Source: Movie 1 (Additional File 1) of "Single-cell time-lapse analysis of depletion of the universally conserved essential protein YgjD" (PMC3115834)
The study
The authors put the essential Escherichia coli gene ygjD under an arabinose-inducible promoter. L-arabinose switches the gene on; glucose without arabinose switches it off, so that the protein is depleted. They film single cells growing into microcolonies and track size, elongation and division of each cell over successive generations.

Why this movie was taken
It is the inducer-present condition for the conditional strain TB80 (Para-ygjD, with relA and spoT intact, so able to make (p)ppGpp). Washed cells from early exponential phase were placed on a pad of LB agar with 0.1% L-arabinose and filmed at 37°C. Single panel, greyscale transmitted light (looks like phase contrast, cells dark; the mode is not stated); no fluorescent marker. Stated interval: one frame per 2 min, 100 frames; the file has only about 66 distinct frames, so time per frame is approximate. No clock is printed. Scale bar 5 µm.

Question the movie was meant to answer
How do cells of this strain grow, divide and look when ygjD expression is induced?

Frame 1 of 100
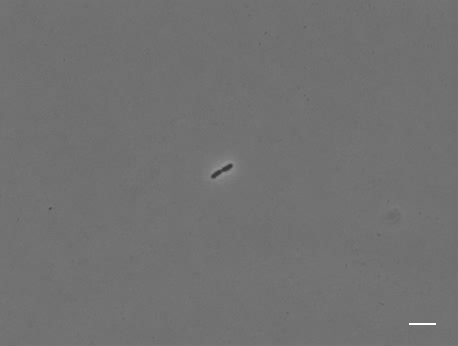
The founder of this microcolony is an *E. coli* cell finishing division, or a pair of sisters that has only just separated. Two rod-shaped halves, each a little over 2 µm long, lie end to end with a deep constriction between them. At such a site, FtsZ and the rest of the divisome normally build the septum that becomes two new poles, while between divisions the MreB-guided wall machinery lengthens the rod at nearly constant width. Transmitted light cannot show whether the cytoplasms are already sealed off from each other.

The strain's survival depends on arabinose: AraC bound to the sugar activates Para and so drives ygjD. Other work shows that YgjD (TsaD) helps make the t6A modification on tRNAs that read ANN codons, which supports accurate translation. With relA and spoT intact, these cells can also make (p)ppGpp, which slows growth and alters cell size under stress. Here the inducer and rich medium are both present, so the movie tests whether supplied YgjD sustains growth coordinated with division over generations.

Both halves are uniformly dense, smooth and similar in length, with no filamentation or lysis. That fits a healthy cell from exponential phase, but one frame cannot reveal its growth rate.

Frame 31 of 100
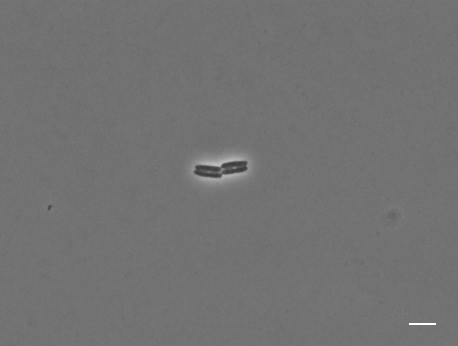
The two sisters have each grown and divided, giving four cells, but not in step. Early on they separated and slid side by side, so the deep constriction seen at the start was a division in its last stage. Each sister then lengthened at nearly constant width from just over 2 µm. One constricted and parted at midcell around frames 20–23, at about 5–6 µm; the other showed no clear break until about frame 28, when it measured roughly 8 µm from end to end. Its septum may have closed earlier while the new poles stayed pressed together, so the true lag could be less than the apparent 12 minutes or so. Lateral wall synthesis and septum building still remain coupled while ygjD is induced.

Each of the four daughters is now about 5 µm long, and some show midcell narrowing, probably the next septation. Summed cell length has risen about fourfold, or two mass doublings; growth speeds up from roughly 30 minutes per doubling in the first half to about 24 in the second, perhaps as cells recover from washing. Growing pairs push against each other at their new poles, and their bend there probably reflects that pressure plus adhesion to the pad. Unchecked growth argues against a strong (p)ppGpp response, though the molecule is not measured.

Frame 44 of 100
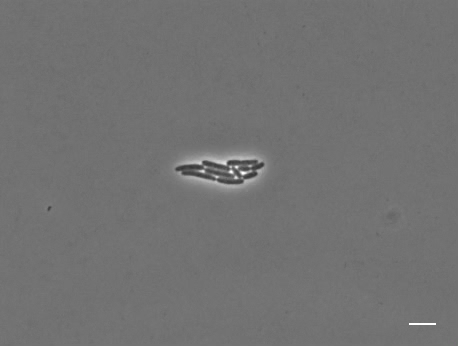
The four cells have all divided into eight, and two of those have already divided again, giving about ten. The midcell narrowing noted earlier proved to be septation. The cell whose constriction was deepest led the way, and its two daughters are the first to finish the next round, as pairs of roughly 2.5 µm cells. The others are still about 5–6 µm long, some with midcell narrowing. This small lead was probably inherited through the lineage, so synchrony is loosening as expected from normal variation in division timing.

Summed length has roughly doubled, over a nominal 26 minutes, so growth continues at about its recent pace with no sign of translation failure or filamentation.

Elongation also reshapes the colony: cells slide past neighbours, and one of the early dividers swings out of line before its two daughters fold at their shared new pole. Compressive growth pressure probably buckled the chain at this flexible junction, leaving small gaps between rods.

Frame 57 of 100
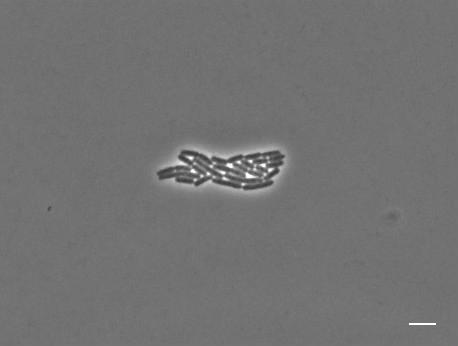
The microcolony has gone through somewhat more than one further round, from ten cells to nearly thirty, and division still keeps pace with growth. The lagging cells finish their round first, giving about 16 by midway; a further round then starts, including at the end where the early dividers lie. That end stays ahead, which supports an inherited lead. Newborns are again about 2.5–3 µm long and mothers about 5–6 µm, so cell size is being held steady across generations, as expected if translation supplies enough envelope and divisome proteins. Covered area has risen 2.1-fold over a nominal 26 minutes, so the larger rise in number reflects where the divisions fall, not faster growth. Nothing suggests YgjD has become limiting, although its level is not measured.

At the opposite end, a row of growing cells folds at its new poles: one daughter swings out sideways, and neighbours then slide into parallel bundles. Elongation against adhesion and friction probably causes this buckling, broadening the colony while all cells remain in one layer. Pad-filled gaps open at the folds, and some narrow as cells grow into them.

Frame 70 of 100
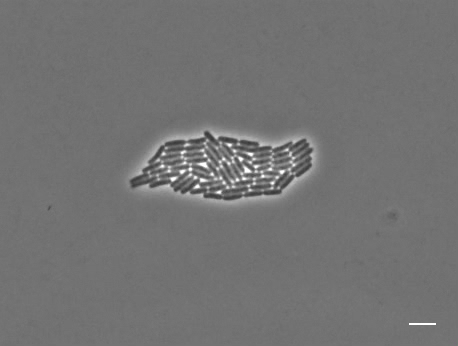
The microcolony has grown from nearly thirty cells to roughly 70, while its covered area has risen a little over twofold in a nominal 26 minutes. Growth has therefore not slowed, and induced ygjD still appears sufficient. The laggards of the previous round finish within about two frames, and cells then mostly lengthen until about frame 64. A burst of divisions follows, leaving side-by-side rows of sisters about 3–4 µm long with their new poles nearly in line, so close relatives still divide almost together. No filaments, ghosts or unusually small cells appear; the paler interior cells probably reflect phase shading.

The narrow waist fills as cells there elongate and slide into a bundle lying obliquely across the colony. Flanking cells stay aligned with its long axis, forming patches of aligned rods. Later, one bundle cell protrudes past the margin, and a row of new daughters at the edge pivots into a tilted stack. Growth pressure is probably still being relieved by sliding and buckling, since the colony remains one layer thick.

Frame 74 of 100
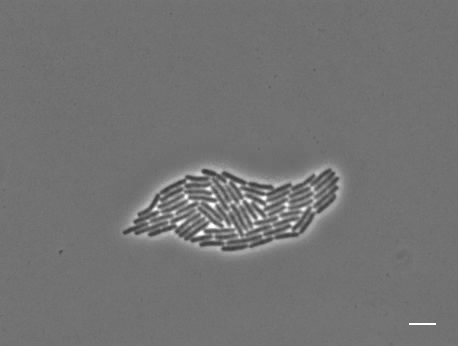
The microcolony is in the elongation part of its loosely shared cell cycle: after the last burst of divisions, most cells are adding length, and I can identify no clear new separations. Typical rods grow from about 3.5–4 µm to 4.5–5 µm at nearly constant width, and the colony lengthens from about 34 to 40 µm. A gain of roughly a quarter over a nominal 8 minutes fits the earlier doubling pace, so there is still no sign of YgjD shortage. Cells are approaching the size at which their ancestors divided, so another round is probably near.

Elongation continues to rearrange the sheet. The cell protruding from the central bundle pivots to lie almost along the margin, probably pushed by growing neighbours. At one tip, paired cells slide past each other until one leads, while the opposite end bends further, deepening the concave flank. The colony's final jump is a field shift, since pad debris moves with it.

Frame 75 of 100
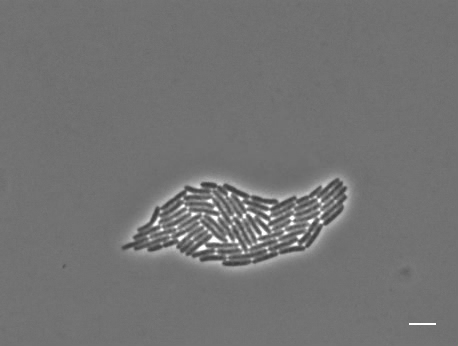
The microcolony is starting its next round of division, as expected from the near-division lengths seen before. Fresh breaks or constrictions appear in a few rods about 5–6 µm long. The clearest is a margin rod near the tapered end, now two daughters of roughly equal length; the inner cell of the oblique pair also opens a gap, one or two rods in the tilted stack probably break, and a rod on the concave flank shows a faint narrowing. Most neighbours are still undivided, so septation begins in scattered cells, reflecting normal variation in timing.

The protruding cell now looks like two unequal segments about 3 and 2 µm long, hinged at a notch, with the outer one lying along the margin. Its earlier pivot was therefore probably partly a fold at a forming septum.

Once the field shift is removed, both tips have moved outward by about 1 µm, lengthening the colony by roughly 5% in a nominal 2 minutes. Elongation thus continues as septa form, with no sign of YgjD shortage.

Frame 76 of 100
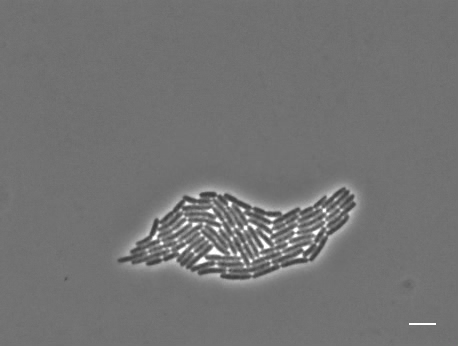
The colony is moving further into its next round of division, and septation is spreading from the few early cells while elongation continues. The rod on the concave flank now has a sharp midcell notch, a bright gap splits the inner cell of the oblique pair, and at least one rod in the tilted stack shows a clear break. These strengthen my earlier, tentative reading of divisions there. Several parallel rods at the far tip now show midcell breaks nearly in line, as expected if close relatives divide together, and the protruding cell has parted at its notch into two daughters. Some lower-margin neighbours remain unbroken at 5–6 µm, so timing still varies among similarly long cells, probably through differences in birth size and septum assembly.

With the field shift removed, both tips have again advanced by about 1 µm, lengthening the colony by about 5% in a nominal 2 minutes. Growth has not paused during division. The packing is nearly unchanged, and nothing suggests that YgjD has become limiting.

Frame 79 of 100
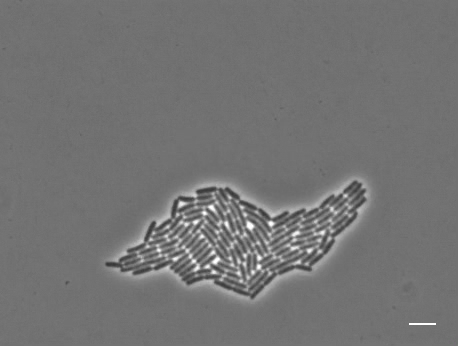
The division round is now sweeping through most of the colony. Many rods that measured about 5–6 µm have become end-to-end pairs of roughly 2.5–3.5 µm, including cells in the central bundle, and the lower-margin rods I described as lagging now mostly show breaks. They were therefore delayed by only a few minutes, and cell size returns to its usual newborn range. Elongation continues: the colony lengthens from about 44 to 48 µm and broadens even more at its middle, in keeping with its earlier doubling pace over a nominal 6 minutes.

The bundle does most of the broadening. Its cells lie across the colony, so their growth probably drives their ends against the margin row, which folds progressively at a pole-to-pole junction into a distinct but still obtuse corner of about 110°. Short cells at the bundle's end move in behind that corner, and the pad-filled gap beside them shrinks. The colony remains one layer thick, without filaments or lysis, so induced ygjD still appears sufficient.

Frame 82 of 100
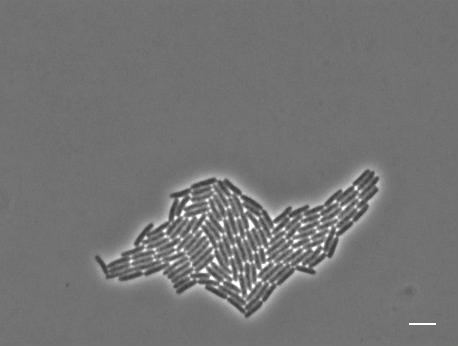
The colony is moving from its division round back into elongation. Most cells are newborns now lengthening from about 2.5–3.5 µm to 3–4.5 µm at steady width, and I see few clear new breaks. Apart from the loose end cell, the colony lengthens by about 11% over a nominal 6 minutes, but its middle broadens by about a quarter, from roughly 21 to 26 µm.

The central bundle still drives this broadening. As its rods lengthen and align end to end across the colony, both margins move outward and the folded corner sharpens from about 110° to nearly 90°.

At the tapered end, the outermost cell swings from nearly axial to steeply oblique, mainly because the pole touching the next cell is carried outward by about 3 µm while its free pole moves less. Newborns advancing behind it probably push that pole forward, and pad adhesion probably holds the free end back. At the upper shoulder, a cell moves into the pad-filled gap beside the margin.

Continued growth and normal newborn sizes give no sign that induced YgjD is limiting.

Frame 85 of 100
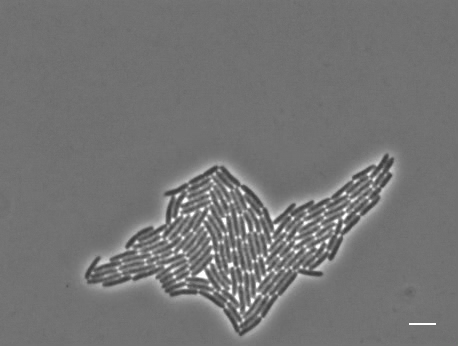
The colony is in the lengthening phase again: most rods are now about 4–5.5 µm long, with few clear new breaks, although one crest cell probably shows a midcell notch. Over a nominal 6 minutes the colony lengthens about 13% and its middle widens about 20%, roughly 26 to 31 µm, so growth has not slowed and induced YgjD still appears sufficient.

The outermost cell at the tapered end explains its own swing. Its free pole stays almost fixed on the pad while the pole touching its neighbour is carried outward about 4 µm, folding it back over the colony. This strengthens the adhesion idea.

The bundle pushes both margins into sharper peaks; the folded corner now passes 90°. Tension along the neighbouring margin row, or pressure from behind, probably rotates the outer cell of the tilted stack into line with that row, mostly between two consecutive frames, while the pad-filled gap behind it widens. Several rods bow, as flexible walls would under compression.

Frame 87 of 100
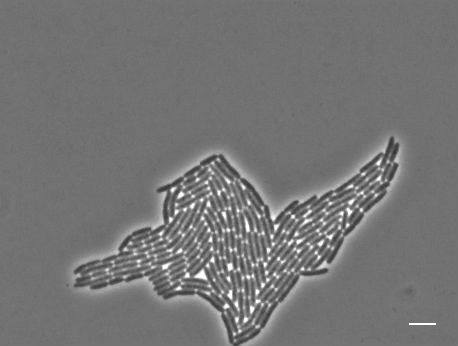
The colony is entering its next round of division. Frame 86 is mainly elongation; then fresh breaks appear between in-line rods in the central bundle, across the tilted stack and probably in the crest row, where a notch was suspected. Neighbouring rods at 5 µm or more remain unbroken, so timing is still only loosely shared. The last round began about 11-12 frames ago, giving a cycle near a nominal 22-24 minutes, in line with the earlier doubling pace. Division therefore still keeps up with growth, and induced YgjD shows no sign of becoming limiting.

Over a nominal 4 minutes the colony lengthens about 6% and its middle widens about 12%, from roughly 31 to 35 µm. The bundle pushes the folded corner outward with little further sharpening. At the tapered end, the folded-back cell comes to lie alongside its neighbours within one frame, probably as advancing rods slide past its adhering pole. The opposite tip bends further, perhaps from uneven elongation or pad drag across the arm.

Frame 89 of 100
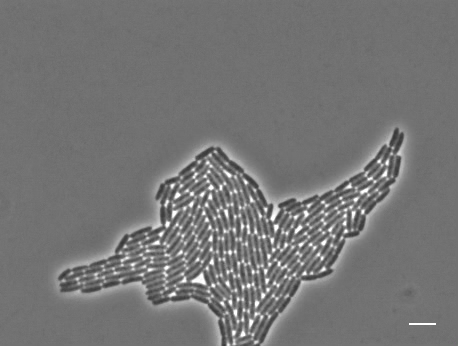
The division round is now spreading through most of the colony, and the junctions it creates serve as hinges where the margin folds. By frame 89 many rods have become in-line pairs of about 2.5–3.5 µm in the bundle, both arms and the margins, including probably the crest-row cell that was only notched before.

The clearest fold is at the free end of the crest row. Its protruding cell breaks into two, and the outer daughter swings down against the flanking cells, mostly between frames 88 and 89. On the opposite shoulder, a bowed rod also appears to divide and kink. Daughters on the lower margin come to lie nearly at right angles. Continued elongation probably loads these rods, and they yield once a septum replaces stiff side wall with a flexible pole-to-pole contact; adhesion probably restrains the free ends.

The colony lengthens about 7% over a nominal 4 minutes, so dividing cells keep growing and induced YgjD still appears sufficient. The folded corner has left the field, so middle width can no longer be measured.

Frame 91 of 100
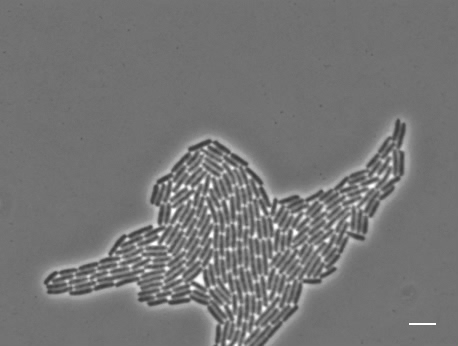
The division round is nearly over and the colony is shifting back to elongation. Many of the 2.5–3.5 µm daughters in the central bundle and arms now measure about 3.5–4.5 µm at steady width, and clear new breaks are few. The tips move about 5% farther apart over a nominal 4 minutes, so growth continues and induced YgjD still appears sufficient. Weaker gap contrast probably reflects focus, not tighter packing.

The last dividers support the hinge idea. The curved lower-margin segment below the long arm becomes two clearly angled cells, and the bowed row under the pad-filled gap breaks into an in-line pair that kinks there, mainly between frames 90 and 91. Elongation probably stored this bending until septation supplied a flexible joint.

Growing cells also close the cleft between the crest and the long arm, mostly by frame 90, probably through sideways expansion of the bundle and arm. The crest becomes blunter as its apex cell tilts flatter, while a short cell beneath the long arm pivots outward, probably pushed by the lengthening rods beside it.

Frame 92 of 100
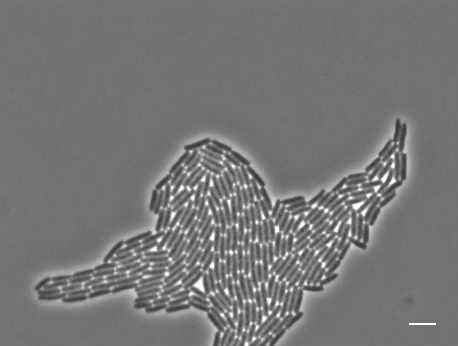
The colony is now in its elongation phase, with most rods lengthening slightly at steady width and no clear new septation. The tips move about 3% farther apart, from roughly 72 to 74 µm, over a nominal 2 minutes. That matches the recent pace, so growth has not slowed after the division round and induced YgjD still appears sufficient. Contrast between the rods is restored without looser packing, which supports focus as the cause of its earlier loss.

Lengthening again works through hinges at the margin. At the shoulder of the crest beside the tapered arm, a short cell rotates to a steeper angle, more in line with the margin row, probably pushed or pulled by its elongating neighbours. Beneath the long arm, the short cell that had pivoted outward now tilts more steeply, while the pad-filled gap near its neighbouring stack appears wider. Uneven elongation and adhesion probably pull these rows apart locally, although sharper focus may exaggerate the opening.

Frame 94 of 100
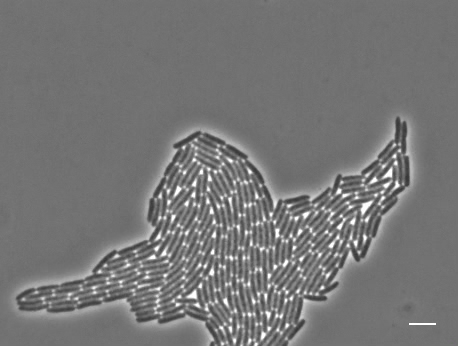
The colony remains in its elongation phase, roughly midway between division rounds, with no clear new septation. A rod along the lower edge of the tapered arm grows from about 4.5 to 5 µm at steady width. That gain of about a tenth over a nominal 4 minutes is close to what a 22–24 minute cycle predicts, so induced YgjD still appears sufficient. The tips separate about 5%, from roughly 74 to 78 µm.

Lengthening again strains the margins. The apex cell of the crest, which had tilted flatter, now steepens and overhangs the adjacent flank; probably its inner pole is lifted by the advancing bundle while its free end adheres. Beneath the long arm, the small stack fans apart and its short end cell swings into a V with a neighbour. The gap beside it enlarges under comparable focus, supporting real separation by uneven elongation and adhesion. On that arm's opposite margin, one rod stands up at a new step. The pad-filled gap at the tapered arm's base instead narrows as neighbouring rods shift into it.

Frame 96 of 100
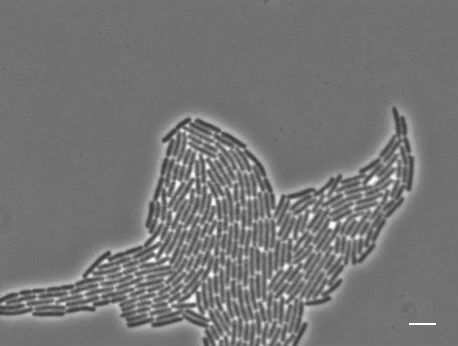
The colony is at the end of its elongation phase, and the next division round is just starting. The crest's apex rod lengthens from about 5.5 to 6 µm or slightly more at steady width, and by frame 96 it shows a midcell notch with a slight bend there. Most of the other rods of 5 µm or more still look unbroken, although softer focus would hide fine septa. Tip separation rises about 4%, from roughly 78 to at least 81 µm as the tapered arm reaches the field edge. Growth therefore continues without sign of YgjD shortage.

In the long arm, lengthening now repairs earlier openings. Rods slide into the large pad-filled gap and mostly close it by frame 95, leaving smaller gaps nearby. The short cell of the V then swings upright beside its neighbours by frame 96. The opening blamed on uneven elongation was thus temporary, probably because continued pressure realigned the rods. The cell standing at the step also leans back along its margin.

The apex cell steepens from roughly 30° to 40° and separates slightly from the next crest cell, consistent with the bundle lifting its inner pole.

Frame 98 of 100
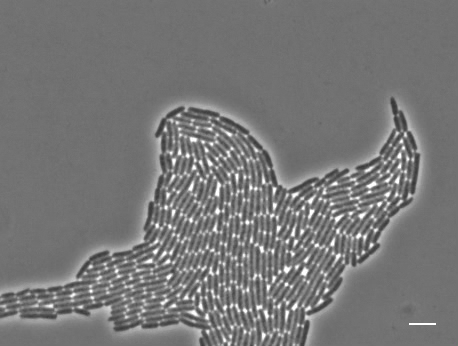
The colony has entered its next division round, as the long rods seen before suggested. The crest's apex rod, about 6 µm long, is the clearest case: it separates into two daughters by frame 97, and its outer daughter then swings steeply down against the flank while the inner one stays close to the old angle. The long cell on the tapered arm's shoulder likewise becomes two angled cells by frame 98, and the outermost rod of the long arm probably divides too. These folds support new septa acting as hinges under elongation and adhesion. Many in-line pairs in the bundle also look freshly separated, although sharper gap contrast may exaggerate their number.

The last round began about 10–11 frames ago, or a nominal 20–22 minutes, so cycle timing is holding. The crest advances about 2.5 µm and pushed cells fill the cleft beside the long arm. Growth and division remain coupled, with no filamentation or lysis to suggest YgjD shortage.

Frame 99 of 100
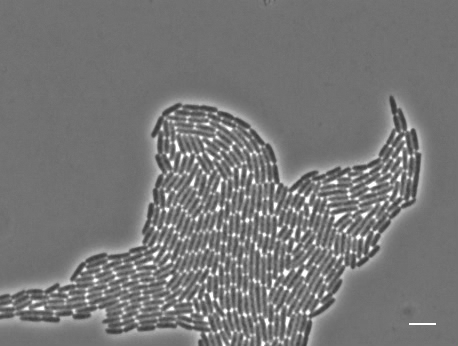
The division round is moving through the crest, where rows of rods are turning into in-line daughters. The two outer rods just behind the apex daughters, both about 5–6 µm long, each become a pair of roughly 3 µm cells, and parallel rods beneath them show fresh breaks too. A long cell on the lower margin of the long arm also divides. Some 5–6 µm rods in the central bundle and on the long arm's margins remain unbroken, so the round is not complete.

Growth continues meanwhile: the crest advances about 0.5 µm and bulges sideways by slightly more. The apex's outer daughter, which had swung steeply down, now splays outward, probably pushed from behind by the widening crest. Below it, a pair of flank cells turns oblique, and on the tapered arm one short cell pivots out of line, probably as compression buckles rows at pole-to-pole contacts. On that arm's lower margin, a tilted cell instead realigns with the row.

Normal newborn sizes still give no sign that induced YgjD is limiting.

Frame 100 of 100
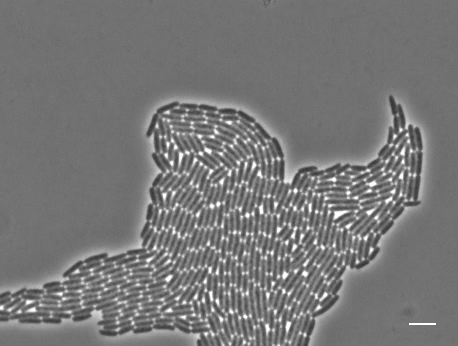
The division round reaches more of the colony as the movie ends. Under the crest roof, rods about 6 µm long become in-line daughters of about 3 µm, and fresh breaks probably extend through much of the upper bundle, though some 5–6 µm rods remain unbroken.

Growth continues meanwhile: the crest widens about 7%, mostly sideways. At the long arm's base, the long cell beside the cleft becomes two daughters that fold sharply, one steep and one flat, again supporting septa as hinges. On that arm's outer margin, a tilted cell turns nearly perpendicular to its row, probably pushed by lengthening neighbours. The tapered arm instead straightens: its shoulder cell flattens, and the short cell I described as pivoting out falls back into line, so that buckle was temporary.

A couple of cells have become several hundred in one layer, with stable rod size and no filaments or lysis. Induced ygjD thus appears sufficient for coupled growth and division, though neither YgjD nor (p)ppGpp was measured.

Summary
Arabinose, acting through AraC, drives ygjD; other work shows that its product is needed to make tRNA t6A, which supports accurate translation (PMC4330362). Here induced *E. coli* cells grew by lengthening at nearly constant width, then built a midcell septum. Two sister halves (frame 1) became four cells by frame 31 (nominally 1 h), about ten by frame 44 (1.4 h), nearly thirty by frame 57 (1.9 h), about 70 by frame 70 (2.3 h) and several hundred by frame 100 (3.3 h). Later division rounds began near frames 75, 86–87 and 96–97, a nominal 20–24 minutes apart. All 100 frames differ and the colony grows throughout, so these times rest only on the stated 2-minute interval. Newborns measured about 2.5–3.5 µm and most dividing cells about 5–6.5 µm. The cells stayed in one layer, so growth pressure was relieved by sliding, buckling and folding. From about frame 79, a bundle lying across the colony pushed both margins outward, forming the folded corner and the crest.

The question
With ygjD induced, these cells grow continuously, divide at midcell and look like normal rods of steady size. The movie answers this clearly in qualitative terms. Frames 1–31 show the first complete cycle, frames 44–70 repeated doublings, and frames 74–79, 86–91 and 96–100 recurring division rounds with elongation between them. I saw no filaments, lysis or progressive shrinking in the visible cells, although part of the colony left the field from about frame 87. Covered area doubled about every 22 minutes after frame 31, close to wild-type MG1655 in the companion movie (about 21–25 minutes, on glucose). The same strain on glucose slowed from about frame 50, to more than an hour per doubling, and its cells became short. Together these support growth depending on induction, though each is one colony. The movie cannot show that YgjD level equals wild type or that (p)ppGpp is low; those need direct measurements.

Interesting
1. New septa act as hinges. Bowed or loaded rods folded where they divided (frames 87–91, 96–100); the crest's apex rod was notched before it folded. Division may set where a growing colony buckles. Other work found that *E. coli* adheres more strongly at old poles, so daughters elongate toward each other and buckle after septation (PMC5856753); adhesion may therefore contribute. Confidence is moderate. Label FtsZ and membrane, vary pad stiffness and adhesion, and block septation with cephalexin to see whether cells bend smoothly instead.

2. Division stays loosely synchronous for many generations. The long cells disappear together about every 10–11 frames, neighbouring sisters' junctions are often in line, and an early lead appears inherited (frames 44–57), although the first two sisters parted visibly at different times. This could reflect shared birth size and timing, or a common local environment. I am fairly sure of the pattern, unsure of the cause. Track lineages and compare relatives with equally close unrelated cells.

3. Growth speeds up: about 30 minutes per doubling in frames 1–15, about 24 in frames 15–31, then about 22. Cells could be recovering from washing or restoring YgjD. Wild type also starts somewhat slowly (about 28, then 26 minutes), so at least part is probably a general recovery. Confidence is moderate in the change, low in the cause. Repeat with many founders, wild type on arabinose, a YgjD fusion and unwashed cells.

